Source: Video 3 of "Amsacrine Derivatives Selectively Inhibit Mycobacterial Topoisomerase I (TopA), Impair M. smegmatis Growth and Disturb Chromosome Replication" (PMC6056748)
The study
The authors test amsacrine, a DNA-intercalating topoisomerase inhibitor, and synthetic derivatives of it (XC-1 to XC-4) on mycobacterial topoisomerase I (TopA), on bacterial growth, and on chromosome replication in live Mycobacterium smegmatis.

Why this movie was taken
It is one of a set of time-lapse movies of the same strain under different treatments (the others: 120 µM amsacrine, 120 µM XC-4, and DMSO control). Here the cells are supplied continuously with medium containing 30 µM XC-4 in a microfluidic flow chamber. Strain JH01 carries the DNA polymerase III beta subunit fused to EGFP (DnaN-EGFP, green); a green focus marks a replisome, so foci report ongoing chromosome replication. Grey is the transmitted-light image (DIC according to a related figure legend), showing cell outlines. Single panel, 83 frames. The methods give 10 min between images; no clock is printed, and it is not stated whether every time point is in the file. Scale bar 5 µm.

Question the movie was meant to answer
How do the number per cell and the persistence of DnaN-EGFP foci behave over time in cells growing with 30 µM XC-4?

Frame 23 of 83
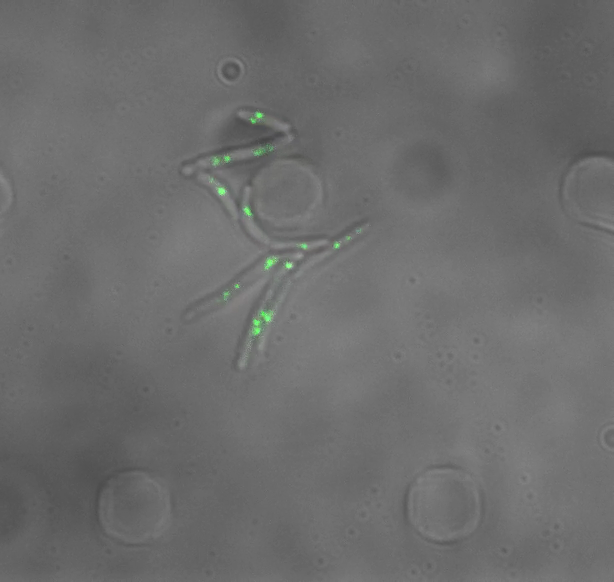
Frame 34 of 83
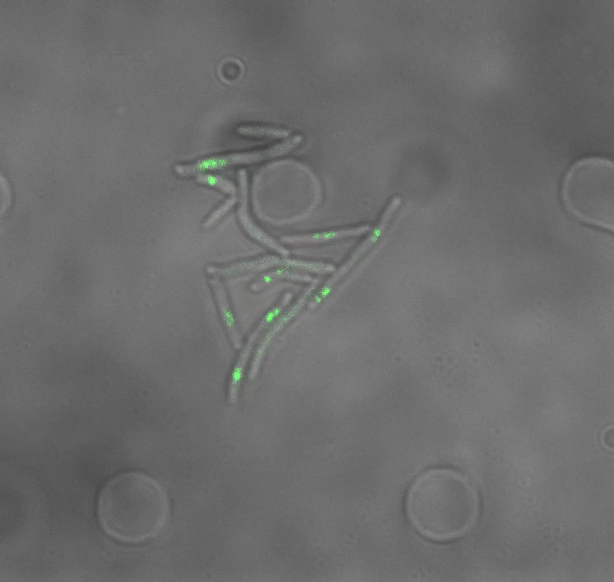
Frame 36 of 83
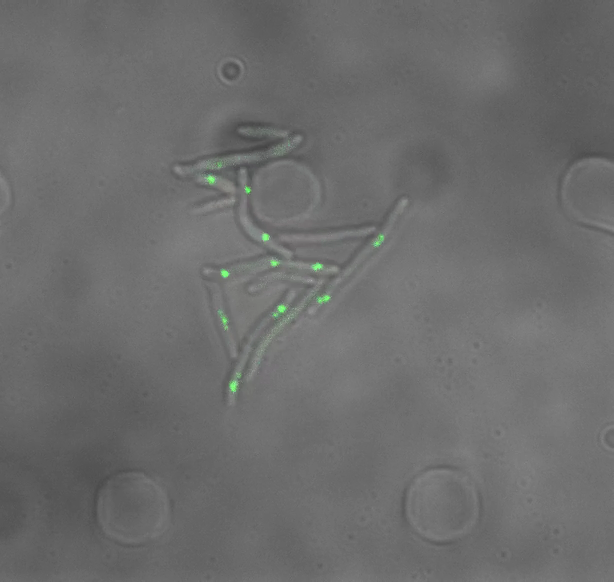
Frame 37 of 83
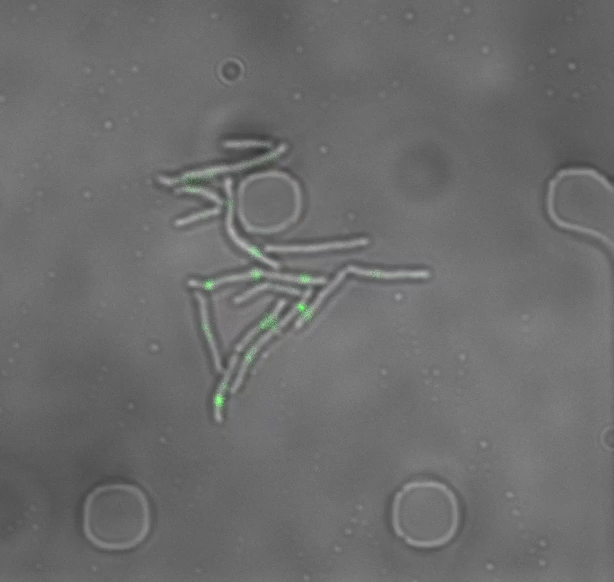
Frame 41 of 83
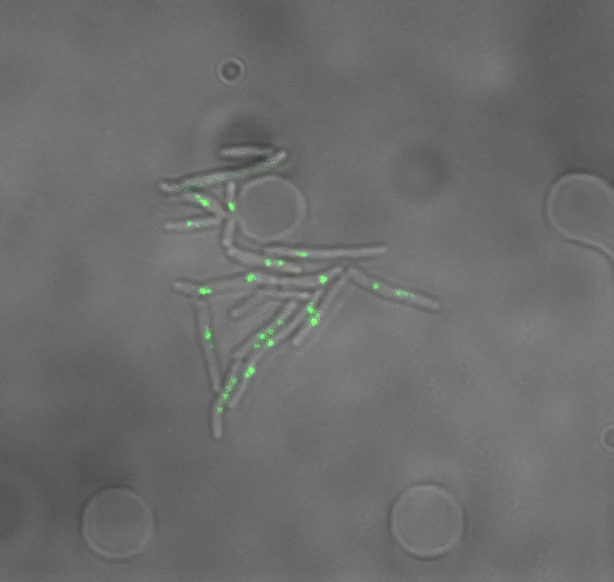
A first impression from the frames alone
The cell that never recovers may have ended its last round early, while its sister's last round ran long. Seen: the upper rod is still empty at frame 17, and foci stand along it at frame 19. After V-snapping (by frame 22), the small outer daughter keeps one or two foci to frame 26 and is diffuse at frame 29. Its signal therefore lasts at most about 110 min at 10 min per image, against about 120-160 min for most rounds followed. Its long sister keeps foci until frames 34-36, roughly 150-180 min, passing through rows of spots at frames 24, 26 and 34. Both cells then stop replicating for hours. Inference: the small daughter may have lost its forks before finishing (collapse, or topological damage under TopA inhibition) and then arrested. The sister may have replicated slowly or run two staggered rounds. The notes treated the long pause but did not link it to the length of the preceding round.

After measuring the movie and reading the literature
One daughter's short DNA-copying round precedes lasting arrest
In one family of mycobacteria grown with a DNA-topology inhibitor, the small daughter (1 of 2 sisters) lost its DNA-copying spots after about 90-110 minutes and showed no further copying or growth for nine hours, while its longer sister copied for 150-180 minutes, paused about four hours and resumed; whether the short round was unfinished is untested.

The decisive tests cannot be run on this file: no terminus marker, DNA content, damage reporter or viability stain for this cell, and only one sister pair. What follows separates what is seen from what is guessed.

Seen. The upper rod is diffuse at frames 13-17. At frame 18 three foci appear together, one in the future outer daughter and two in the future long sister. The outer daughter has bright foci to frame 26, a remnant at 27 and none at 28: 90-110 min. The sister's two clusters last to frame 33 and to 34-36: 150-180 min. The sister then pauses about four hours, reloads at frame 60 and divides. The outer daughter has no focus through frame 83 and no net growth, 3.8 µm at frame 22 and 3.3 at 82. So one of three simultaneous rounds was short, and one of two sisters recovered.

How unusual is this? Rounds followed by eye lasted 13-16 frames, and 13 isolated linked tracks 13-17. That set was selected for whole tracks. Six shorter linked tracks were not checked, and in DMSO 3 of 14 automatic tracks last 10 frames. The firmer comparison is the paper's Fig. 4C: at 30 µM XC-4 the whiskers run about 130-160 min, with low outliers near 120 and 40, and DMSO has one near 80.

Field-wide focus loss is unlikely, since sister foci stay bright. The outer daughter's diffuse signal was about half the sister's at frame 36 and closer to it by frames 46-57, so early loss of protein is not excluded. Whether growth stopped before or after the foci vanished is within measurement error.

The most likely reading is an unfinished round in a failing cell, about 45%. A fast complete round is about 30%, failure from birth about 15%, and foci below the display threshold about 10%. The sister's rounds are not staggered between nucleoids, but re-initiation within a nucleoid is possible.

As a rule, "short round, then arrest" rests on one cell. Against it, the sister and two cells in the 120 µM XC-4 movie paused for hours without a short preceding focus period, though the start of the latter's rounds is unclear.

The source paper plots short lifetimes as outliers and counts focus-free cells, without following this family. Replisome collapse with lasting growth arrest is already known in this species (PMC6761567), as are daughters of which only one re-initiates (PMC8069432). What remains is one well-timed sister pair, a modest example of a known kind.

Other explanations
1) Fast but complete round, then arrest for another reason: about 30%. For: ordinary-looking end, rare short rounds without drug (Fig. 4C DMSO outlier). Against: the two sister rounds that loaded in the same frame took 50-70 min longer.
2) Cell failing from birth (V-snap injury, poor inheritance), with the early round end as a consequence: about 15%. For: no net growth after birth. Against: it kept a split pair of foci for several frames after birth; the order is not resolved.
3) Visibility: last foci below the display threshold: about 10%. For: faint specks at frames 30-34, dim diffuse signal at 28-36. Against: sister foci nearby stay bright at frames 28-33, outline sharp.
Family-wide sickness (both daughters paused; the mother rod was silent in frames 13-17) is compatible with all of these.
Sister: staggering between its two nucleoids is ruled out by loading in the same frame. Re-initiation or multifork replication within either nucleoid is not excluded; the rows of spots would allow it, as would slow forks.

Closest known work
Nearest: PMC6761567 (opened), M. smegmatis replisome TLMM from the same group. Nalidixic acid: rapid focus loss read as replisome collapse, plus growth arrest. Griselimycin: short-lived abortive foci, and 50% of 20 cells with dispersed chromosome signal did not elongate further. Same: early replisome loss and lasting arrest. Differs: drugs, doses and markers, and arrest across treated cells rather than in one of two sisters.
PMC8069432 (opened), same JH01 strain: another topoisomerase inhibitor lengthens C; of cells that terminated, 50% had no re-initiation in either daughter, 8% in only one. Same: unequal fate of sisters. Differs: drug, no short round.
PMC5338351 (opened): normal C of 120±9 min (DnaN-FP) and multifork cells.
PMC5871693 (not opened; abstract only): unequal mycobacterial daughters.
Left as new: only this single pair, with a short and a long outcome after loading in the same frame.

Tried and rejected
- Fixed-box intensity after frame 36 missed the cell (zeros); replaced by axis profiles. The sister profile in a check was off-axis; redone in a check.
- Automatic linking breaks at V-snapping and merges rounds (18-47, 31-57); it also broke the outer daughter's own round (22-27), so that round is timed by eye and intensity. Tracks in the other movies are unverified.
- Field-wide focus loss and repeated frames: rejected.
- My earlier claim that growth stopped before the foci vanished: withdrawn, within measurement error.
- My earlier claim that this is the shortest round in the movie: withdrawn, six short tracks unchecked.
- My earlier full rejection of staggered rounds: narrowed to staggering between the two nucleoids.
- Searches gave no closer paper.

